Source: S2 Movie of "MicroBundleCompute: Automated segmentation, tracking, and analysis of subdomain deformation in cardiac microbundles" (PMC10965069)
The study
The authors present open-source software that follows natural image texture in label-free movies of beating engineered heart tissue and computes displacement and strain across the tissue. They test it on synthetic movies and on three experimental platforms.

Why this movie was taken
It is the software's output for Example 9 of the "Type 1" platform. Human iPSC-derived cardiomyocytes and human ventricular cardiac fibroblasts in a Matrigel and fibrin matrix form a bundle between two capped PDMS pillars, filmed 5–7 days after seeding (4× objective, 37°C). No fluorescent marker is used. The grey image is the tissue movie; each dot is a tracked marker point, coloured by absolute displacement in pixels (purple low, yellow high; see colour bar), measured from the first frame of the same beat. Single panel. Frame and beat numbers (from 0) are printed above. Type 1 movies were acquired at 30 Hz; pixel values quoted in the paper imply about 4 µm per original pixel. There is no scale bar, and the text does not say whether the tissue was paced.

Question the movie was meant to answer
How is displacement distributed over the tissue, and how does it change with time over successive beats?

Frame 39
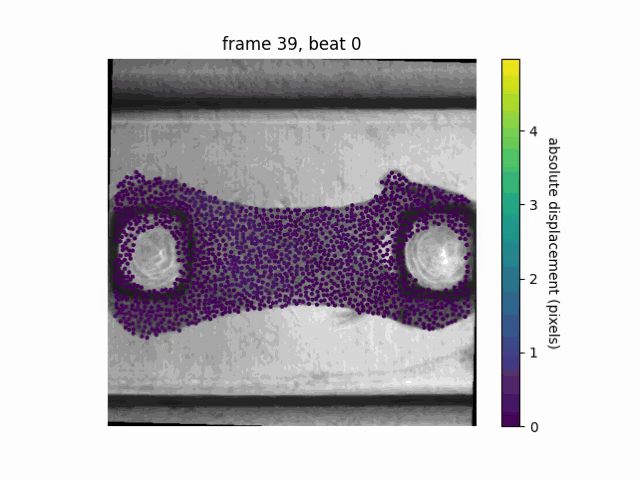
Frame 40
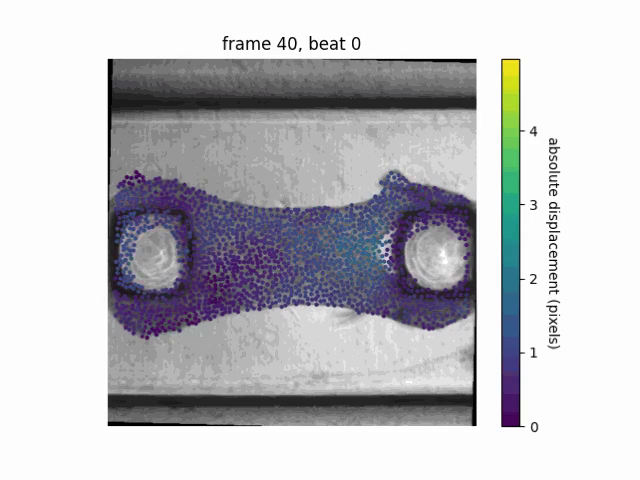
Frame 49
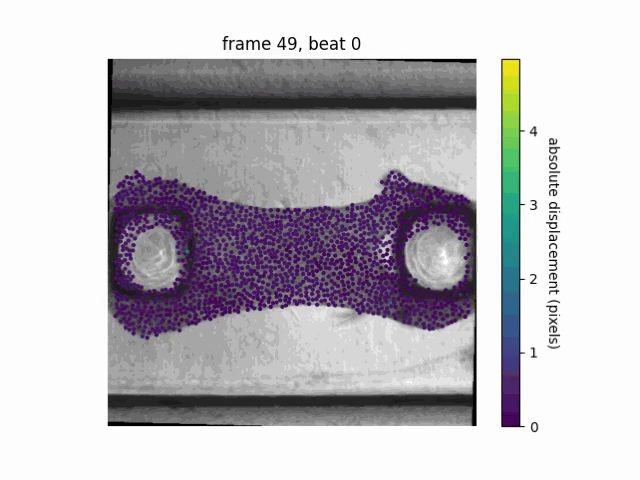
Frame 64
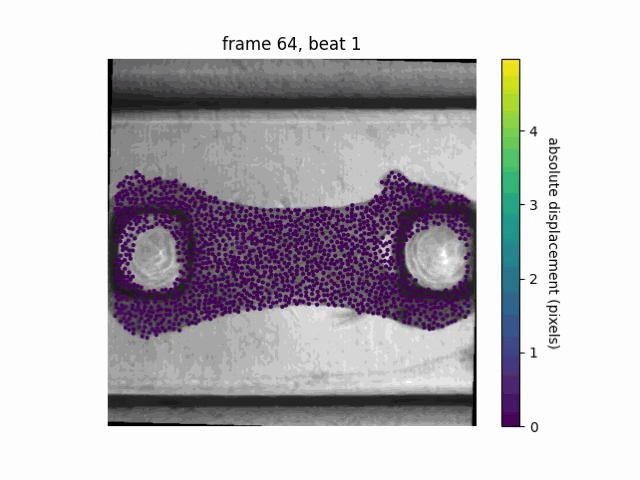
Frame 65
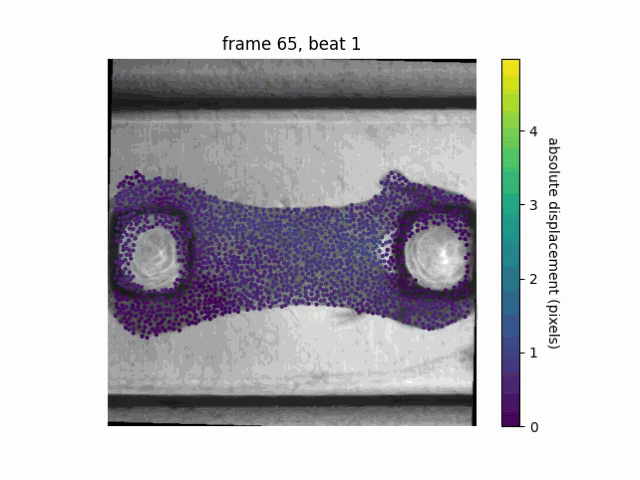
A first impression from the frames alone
The still zone does not retrace its path during relaxation. During shortening the nearly still zone moves from a shaft corner near one pillar to mid-shaft. During relaxation it was seen to drift on toward the gap instead of back to the corner, most clearly in beats 1 and 2, while the shaft near the non-gap pillar keeps a larger share of its shift. The deformation therefore traces a loop over the beat. The gap side appears to lead both in shortening and in release, as a small time offset along the bundle would produce. Viscoelastic matrix or a regional difference in relaxation could also cause it (inference). Both pillars rise and recoil together, so measuring pillars alone would miss this.

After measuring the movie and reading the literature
Heart tissue's still point loops each beat
In this strip of lab-grown human heart tissue, the point that stays still moves along the strip during each of six beats and does not return by the same path, probably because the two ends contract slightly out of step, although the two posts it pulls on move almost together.

The cause is untested: no calcium, voltage, pacing or drug is available here. The movement itself is seen.

When this bundle beats, both pillars are drawn inward and one cross-section of the shaft stays put. The first reader saw that this section does not retrace its path. I tracked raw tissue texture in the companion strain movie, which shows the same frames. In 6 of 6 beats the point of zero axial motion starts near the left pillar, reaches mid-shaft at peak and moves on toward the gap during release. At 60% of peak shortening it sits at 252±4 px contracting and 283±4 px relaxing, without overlap. Background, drift and a pillar control are too small to explain this. In the displayed colours, which mix in transverse motion, the onward drift shows in only three of the five beats fully printed.

Displacement of the gap side leads by about 20 ms in both phases, but displacement is not contraction. The gap end is stretched by about 0.7 px as shortening begins and appears shortened late (4/4 beats printed). The paper's strain dots rise last beside the gap. So the gap end looks like a follower, dragged by tissue to its left. The pillars differ by only 2-4 ms and would hide this.

Several results go against a simple left-to-right wave. First visible shortening is mid-shaft in four beats; strain release is not ordered; the two shaft halves do not differ clearly in timing. A late gap end is the best account, at about 55%; a passive or viscous gap end, or regional relaxation differences, remains open at about 30%.

Across tissues the loop appears in 2 of 4. Example 10 is a mirror image in 7 of 7 beats, its right end shortening before being stretched, although its strain columns are not ordered end to end. Two Type 2 tissues show little shift, judged from one beat each. The gap therefore does not set the direction: both Type 1 tissues have one on the right, yet they loop opposite ways.

The source paper plots regional strain over one beat and mentions synchrony or its lack, but shows displacement only at peak. Later work by the software's developers measures strain asynchrony across many bundles, and early shortening with rebound stretch is known from dyssynchronous ventricles. What is left as new is the still-point path in two tissues. Calcium imaging, or pacing from each end, would test whether its direction marks the late end.

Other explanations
1. Regional relaxation, or a passive/viscous gap end stretched by the rest, without activation delay: about 30%. For: disordered Ecc release and mid-shaft first shortening; sparse tissue at the gap; C4 extends at peak in Fig 5. Against: late Ecc rise at the gap side, apparent late shortening of the gap end. Not excluded.
2. Gap side is the contractile leader (first reader's hint): about 5%. For: its displacement leads in both phases. Against: its strain rises last and its end is stretched at onset.
3. Tracking drift, camera motion, reference-frame or colour-scale artefact: under 4%. Against: still background, drift removal, pillar control near zero, little shift in two Type 2 tissues by the same tracking, partial agreement with colour decoding.
4. Out-of-plane rocking or parallax: about 6%. Could bias amplitudes; hardly gives opposite-signed timing at the two ends of the shaft, but no depth data exist to test it.

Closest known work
Nearest opened: PMC13492994 (passages; later work by the software's developers): strain peak asynchrony, global synchrony index and DTW distance for such microbundles (670 tissue examples in one analysis), so asynchrony is an established measured property. Left as new, in the passages read: the path of the still point and its contraction-relaxation loop; no hit for hysteresis.
PMC10965069 (source; passages and figures opened): same tissue, per-subdomain strain curves, 'lack of synchrony'; no still-point path.
PMC10716988 (passages): early shortening then rebound stretch of the earlier-activated wall in dyssynchronous ventricles, same mechanics as the leading end of Example 10; differs in being whole ventricle, clinical data and 0D model.
PMC7511828 and PMC11304080 (not opened; search openings only): motion vectors with field potentials in cell sheets; pillar tracking only.

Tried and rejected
Small tracking windows through the strain dots gave erratic values, since dots and grid lines do not follow the tissue or change colour; replaced by full-height, dot-masked, robust windows. A check gave no output. Shaft-half timings did not separate and are reported as against. Half-times of the right end segment in a check are meaningless because it changes sign; raw traces in a check are used. C4 timing is unusable (decoded strain near zero). Example 10 columns are not ordered. No conduction velocity is claimed. Type 2: the matched-shortening test was not run (call budget); Example 5 also shows a leftward move of the zero late in relaxation, below about 20% of peak, where baseline residuals of 0.1-0.2 px make it unreliable.

